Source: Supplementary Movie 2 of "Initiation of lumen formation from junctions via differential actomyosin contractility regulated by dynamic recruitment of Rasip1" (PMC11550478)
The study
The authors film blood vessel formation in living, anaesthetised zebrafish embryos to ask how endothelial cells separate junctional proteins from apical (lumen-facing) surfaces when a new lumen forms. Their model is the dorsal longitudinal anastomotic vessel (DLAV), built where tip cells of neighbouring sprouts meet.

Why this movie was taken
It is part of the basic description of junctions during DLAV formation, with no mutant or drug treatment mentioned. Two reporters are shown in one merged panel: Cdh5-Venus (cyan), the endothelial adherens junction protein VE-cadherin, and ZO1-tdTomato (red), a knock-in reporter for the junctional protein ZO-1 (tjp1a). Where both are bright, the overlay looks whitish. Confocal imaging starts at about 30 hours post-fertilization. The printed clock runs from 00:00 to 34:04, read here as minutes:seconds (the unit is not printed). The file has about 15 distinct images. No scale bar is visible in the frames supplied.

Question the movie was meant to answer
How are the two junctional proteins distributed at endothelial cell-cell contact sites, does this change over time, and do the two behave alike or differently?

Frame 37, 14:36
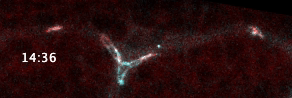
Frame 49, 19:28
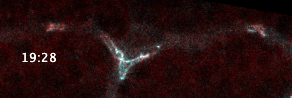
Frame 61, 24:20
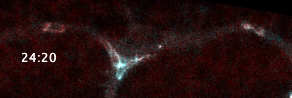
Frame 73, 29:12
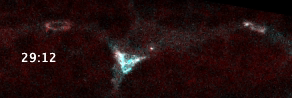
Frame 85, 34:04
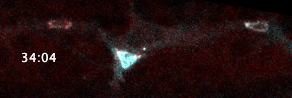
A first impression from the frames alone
The final VE-cadherin-rich triangle is partly a new area filling the notch between the branches, not just the old triangle shrinking. Seen: through frame 56 the enclosed triangle lies ventral to the branch point and the notch between the two branches is dim. From frame 68 a VE-cadherin mesh occupies that notch. At frame 73 a bright internal line separates a hazy upper compartment from a smaller lower one. By frame 85 both merge into one filled triangle whose upper edge spans the former notch, while the old ventral part has mostly been taken up. My notes called this compaction of one triangle, which misses the added dorsal area. Inference: a new cell face or cell overlap may be created as the ventral contact is lost, so the contact would be relocating dorsally, perhaps by one endothelial cell sliding over another. A membrane fold rotating into view is the main alternative, and overall dorsal drift of the vessel explains part of the shift.

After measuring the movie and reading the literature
Contracting three-armed vessel junction, not a new contact
In one vessel sprout, the bright VE-cadherin triangle at the end of the movie is best read as a three-armed ring of cell junctions pulling in its arms and becoming compact; most of the apparent new area above the old branch point is the whole tissue drifting upward.

What cannot be tested comes first. There are no 3D stacks, mosaic membrane labels or myosin reporter for this movie, so new membrane, cell ownership and force are all untested, and the case is one sprout in one movie.

At the top of that sprout sits a three-armed junction, most likely the ring between tip and stalk cells around an existing pocket of future lumen (inferred from position and Figs 1A and 2B). The first reader saw it end as a bright triangle and proposed new contact area in the notch between its upper arms, perhaps from one cell sliding over another.

The picture is partly real. At frames 67-79 a bright internal line separates a dim upper mesh from a smaller lower compartment, in both VE-cadherin and ZO-1. Arms and ventral tip pull in; solidity rises from 0.52-0.66 to about 0.9, area falls by about a quarter overall and mean intensity rises by about 60%.

The added dorsal area largely disappears. Lateral contacts drift dorsally by 9.4 and 13.5 pixels, tissue by about 8. Uncorrected, the notch edge climbs about 15 pixels. By half-maximum after correction, it does not advance by frame 73 and gains 1-2.5 pixels by frame 85, in either channel and with either drift estimate. A fixed threshold gives 2-3 pixels. The internal line moves ventrally, 65.5 to 70. The final merging is partly cyan saturation; red keeps internal structure.

Evidence against me: 7-18% of final bright pixels are new ground, no rigid motion of earlier shapes reproduces the triangle, and area does not shrink after frame 55.

A large dorsal extension is detectable elsewhere. In Movie 15's left ring the edge passes from about 26 pixels ventral to 10 dorsal of a neighbouring contact, and Fig. 6D prints that sequence. Compaction with brightening recurs in 2 of 3 other tip-stalk rings, in Movies 1 and 15, without drift or focus control.

The best reading is contraction of a tip-stalk pocket. The source paper reports local and global constriction, and PMC11564304 reports oscillating tip-stalk rings whose contractions straighten junctions. Junction-based lamellipodia fit poorly: there ZO-1 first stays on the old line, which is pulled forward; here ZO-1 is in the mesh and the line moves away, although sparse sampling could hide early steps. Tilt of a ring in a flattened stack remains possible.

What is left as new is one shape sequence in one sprout; the kind of event is already in print.

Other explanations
(1) Tilt or fold of the ring turning an edge-on face into view. For: Z-stacks were flattened; the line leaves the dorsal edge in one interval (f55-61). Against: nothing decisive; needs the 3D stack. About 0.3, and compatible with contraction.
(2) Junction-based lamellipodium, one cell sliding over another (PMC6119192). For: an old line plus a VE-cadherin-filled area. Against: in that paper ZO-1 first stays on the old junction and the old junction is pulled forward; here ZO-1 is in the mesh at about the line's ratio and the line moves away from the dorsal edge. Sampling every 2:26 could miss the early phase (tens of seconds there). About 0.1.
(3) New dorsal pocket growth as in Movie 15/Fig. 6D. For: a similar sequence of shapes. Against: there the edge passes from about 26 px ventral to 10 px dorsal of the neighbouring patch and the ring opens; here 1-2.5 px and the structure compacts. About 0.1.
(4) Pure drift, saturation and blur with no change in form: rejected, since solidity and arm lengths change.
These overlap and do not sum to 1.

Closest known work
Nearest: PMC11564304 (text passages opened, figures not viewed): tip-tip and tip-stalk rings oscillate between expansion and constriction from 30 hpf; contractions straighten junctions and remove excess interfaces. Same vessel, stage, reporters and process. Left as new: only the particular three-armed-to-triangle shape with an internal line, in 1 sprout.
PMC11550478 (source, opened): Fig. 6D/E, Movie 15, constricting and reopening tip-stalk pockets in wild type. Same structure and notch sequence; differs in the Rasip1 reporter, and the Fig. 6D pocket expands.
PMC6119192 (opened): junction-based lamellipodia at the DLAV, VE-cadherin-filled protrusion and double ZO-1 line. Nearest to the sliding idea; differs in ZO-1 behaviour and in the direction of line movement.
PMC8380458 (opened): collapse of junctional rings in rasip1 mutants; differs by genotype.

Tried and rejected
Rigid shift or rotation of earlier shapes onto f85: best IoU 0.49-0.60 for the frames tested from f1-55, so the final triangle is not merely the earlier bright shape moved; this counts against a pure translation. Fixed notch polygon: too sensitive to 2-px jitter before f85. Mask solidity of the Movie 15 left ring: noisy and cropped by the frame, not used; midline peaks and dorsal edge against the tip-tip patch used instead, whose early values jump when the arms are open. Movie 1 outlines at f127 and f144 fall on caption text and were dropped. The black-corner edge moved 1-2 px and was not used for drift.

